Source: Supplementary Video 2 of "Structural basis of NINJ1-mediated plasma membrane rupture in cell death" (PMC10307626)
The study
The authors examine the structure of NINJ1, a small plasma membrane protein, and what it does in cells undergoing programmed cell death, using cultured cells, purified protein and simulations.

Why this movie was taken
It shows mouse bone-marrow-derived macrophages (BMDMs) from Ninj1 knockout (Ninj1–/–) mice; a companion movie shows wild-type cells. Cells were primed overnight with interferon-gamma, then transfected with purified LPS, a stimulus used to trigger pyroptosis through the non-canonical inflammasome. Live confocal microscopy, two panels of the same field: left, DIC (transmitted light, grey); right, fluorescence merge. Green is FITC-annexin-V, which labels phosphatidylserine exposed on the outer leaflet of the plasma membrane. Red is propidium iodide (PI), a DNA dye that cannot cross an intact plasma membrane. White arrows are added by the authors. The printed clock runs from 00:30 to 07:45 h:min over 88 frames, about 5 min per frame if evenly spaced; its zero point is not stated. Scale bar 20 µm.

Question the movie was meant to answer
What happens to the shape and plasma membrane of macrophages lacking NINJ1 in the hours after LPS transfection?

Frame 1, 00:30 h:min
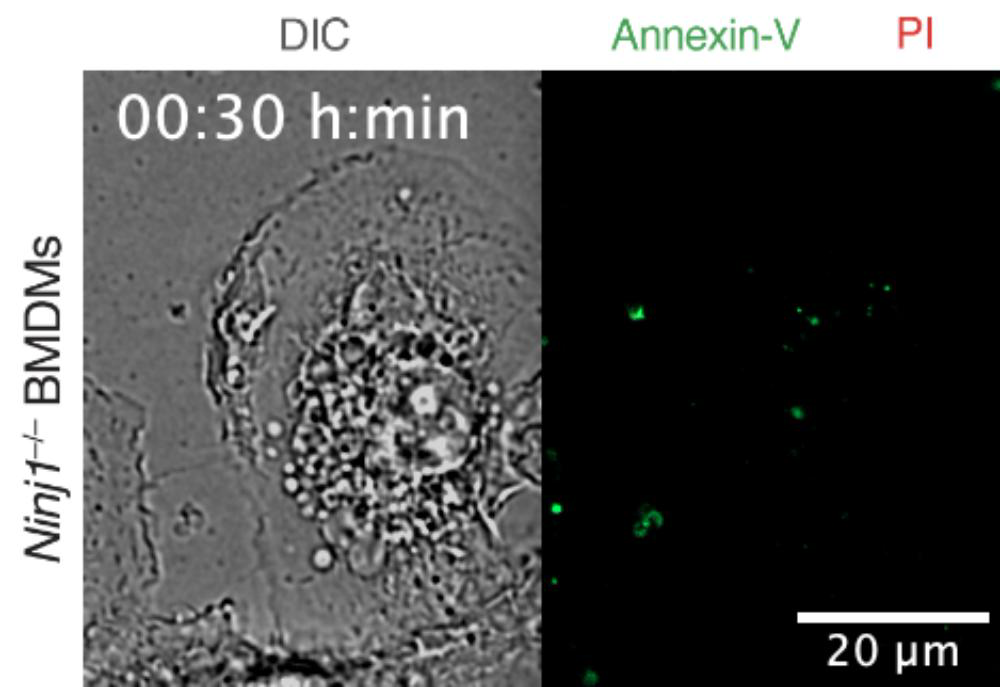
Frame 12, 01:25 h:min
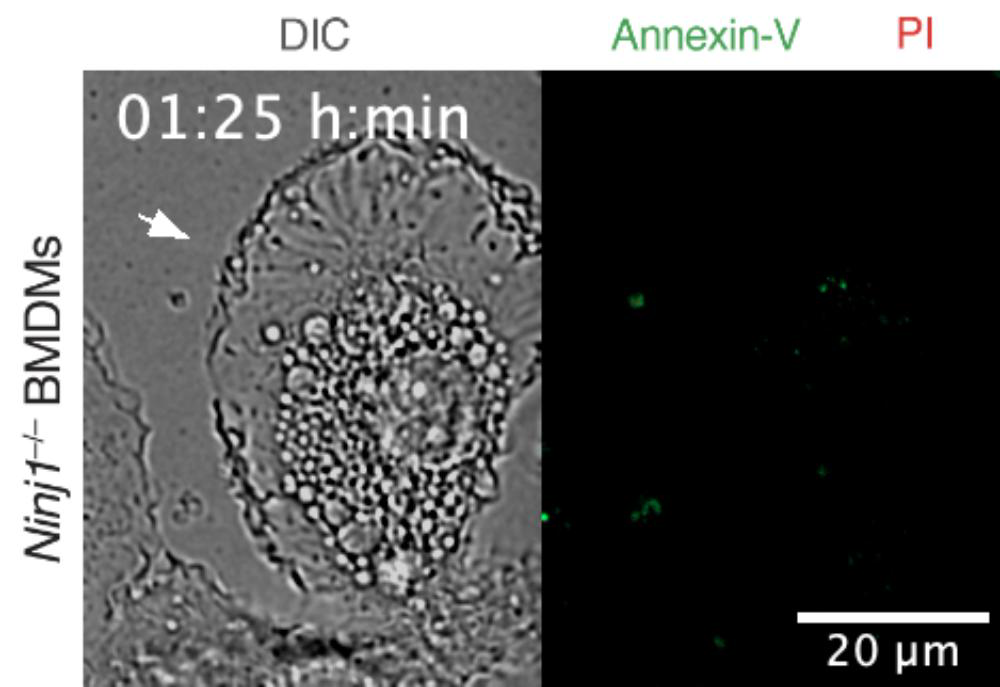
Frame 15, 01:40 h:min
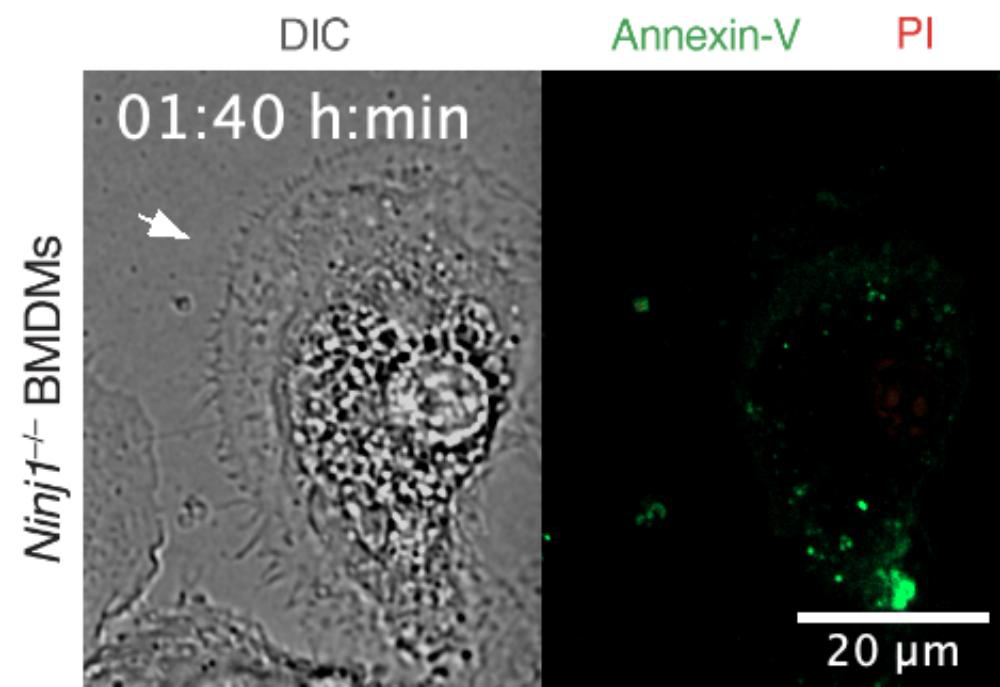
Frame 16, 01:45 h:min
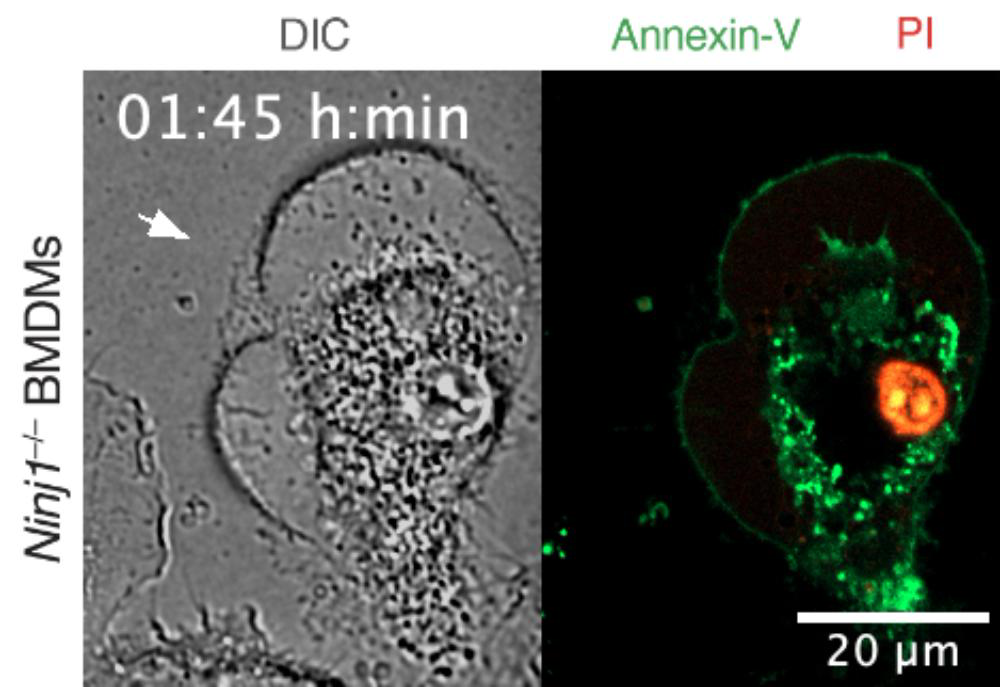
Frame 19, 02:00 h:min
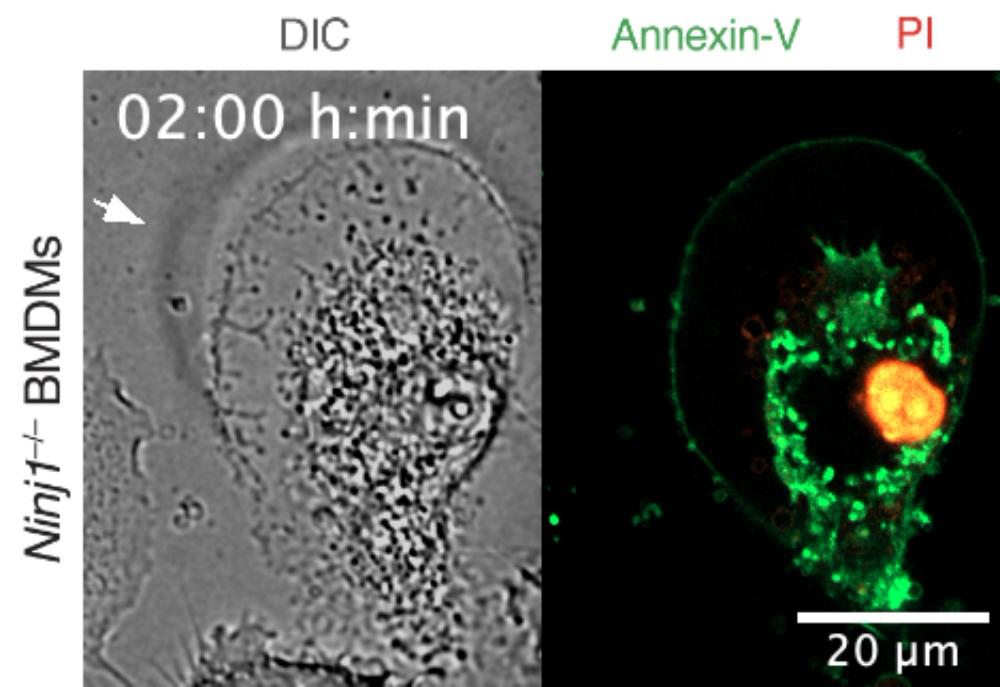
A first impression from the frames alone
Phosphatidylserine exposure begins at one pole before clear PI entry. Seen: very faint annexin-V specks at the tail at 01:25, a faint patch at 01:30, then a bright patch by 01:40, when PI in the nucleus is only just visible. The rest of the outline is still almost unlabelled. Inference: the first pores, calcium entry, scrambling or repair shedding may be focused at the trailing pole or at a cell contact. Earlier focus shifts and carried debris could mimic the faintest spots.

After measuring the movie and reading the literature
Death signal first appears at cell's tail
In one dying mouse macrophage lacking NINJ1 (1 of 1 that could be scored), the membrane lipid signal of death showed first as a patch on the cell's tail, 5 to 10 minutes before it covered the cell and before most of a leak-marking dye reached the nucleus; the one normal cell did not do this.

What could not be tested comes first. The movie has one scorable Ninj1-/- cell, one focal plane, five-minute steps, and no marker for pores, calcium or repair. The one wild-type cell speaks against a general rule.

Macrophages dying by pyroptosis leak through gasdermin pores and display phosphatidylserine (PS), which annexin-V labels. In 1 of 1 knockout cell the label starts on the narrow tail. Specks at 01:25 are no brighter than earlier debris. A 118-pixel patch at 01:30 is marginal, because the tail is then not clearly ahead of the top of the cell. At 01:35 the patch is distinct (685 pixels) and at 01:40 large (2,652 pixels). Measured against its own final label, the tail tip is at 13% and then 54%, while the next highest band is at 5% and 16%. Nine combinations of threshold and reference frame, corrected for drift, keep the tail first at both times. At 01:45 the whole cell is labelled as big blebs form.

Nuclear propidium iodide goes from nothing at 01:30 to 0.4%, 2.6% and 95% of plateau. The patch therefore leads bulk dye entry by 5-10 minutes, but its first distinct frame also holds the first real trace of dye.

I had suspected a focus shift because a debris speck dimmed. That was a clipped measuring box; two specks keep steady brightness in frames 11-16. The flat lamella is sharp in transmitted light at 01:35 and unlabelled, and the patch overlies the cell's neck. Against this, the lamella blurs at 01:40, the tail changes shape, and it touches a neighbour. Stacked membrane or attached foreign membrane remain possible. I give 62% to a true local start in this cell.

In wild type (0 of 1) the dye is at 53% while annexin is at most 1.6% in every sector; the rim then brightens all round. That cell has no similar tail. One cell per genotype supports no NINJ1 effect.

Extended Data Fig. 1f prints the 01:40 frame with the patch, without comment. Annexin-V leading PI by 3-12 minutes in macrophages is published (PMC6294780). Gasdermin D is known to cause local calcium flares without a preferred site (PMC8748731), and a local PS start would fit such a flare (inference). What remains new is the tail position, in one cell: a lead, with its cause untested.

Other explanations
(a) Geometry, about 18%: annexin rises everywhere but the narrow, folded tail stacks more membrane in the plane. For: tail stays among the brightest sites; DIC changes at frame 15. Against: normalising each band to its own final value leaves the tail about 3.3 to 36 times ahead at frame 15 (54.1 against 16.2 to 1.5); fiducials steady; DIC neck texture is not sharper when the patch appears (6.1-7.4 at frames 13-15, 9.7 at 16). Bands cannot remove shape change between 15 and 16.
(b) Debris or neighbour membrane under the tail, about 14%. For: similar loose specks in frames 6, 8, 11; neighbour touches the tail. Against: fourfold growth, under 1 um movement, merging with the cell's label.
(c) Local tear exposing the inner leaflet, about 6%. For: PI trace in the same frame. Against: PI only 2.6% when the tail is at 54%. Annexin cannot tell the leaflets apart.
Annexin-before-PI may partly be dye sensitivity, as PI must accumulate on DNA (inference).

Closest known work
Nearest, PMC6294780 (opened): pyroptotic BMDMs become annexin-V positive about 9-12 min (LeTx) or 3 min (FlaTox) before PI. Same: cell type, dyes, order. Differs: whole-cell intensity in the passages read; NINJ1 present; its authors could not separate leaflets.
PMC8748731 (opened): active gasdermin D gives local calcium flares, mean about 10 um, at sporadic sites without simple spatial preference. Same: local event in gasdermin-permeable cells. Differs: calcium, not PS; site map from HeLa.
PMC5501695 (opened): necroptotic cells expose PS before permeabilisation and shed PS-positive vesicles. Differs: other pathway; no polar site in the passages read.
PMC9754625 (opened): no annexin passage found.
Left as new: only that the onset sat at the tail in one cell.

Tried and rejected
Frame-12 specks as onset: rejected. Frame 13 as a robust tail lead: rejected. PS strictly before any PI: rejected at this time step, PI trace in frame 14. Focus jump inferred from a check: my error, box clipping. Saturation in frames 13-14: rejected. Wild-type repeat: not found; an early left sector in a check is where a neighbour was already labelled, and is absent after masking. Other knockout cells: off-frame. Searches for polar or focal PS onset: no direct match, titles and openings only.

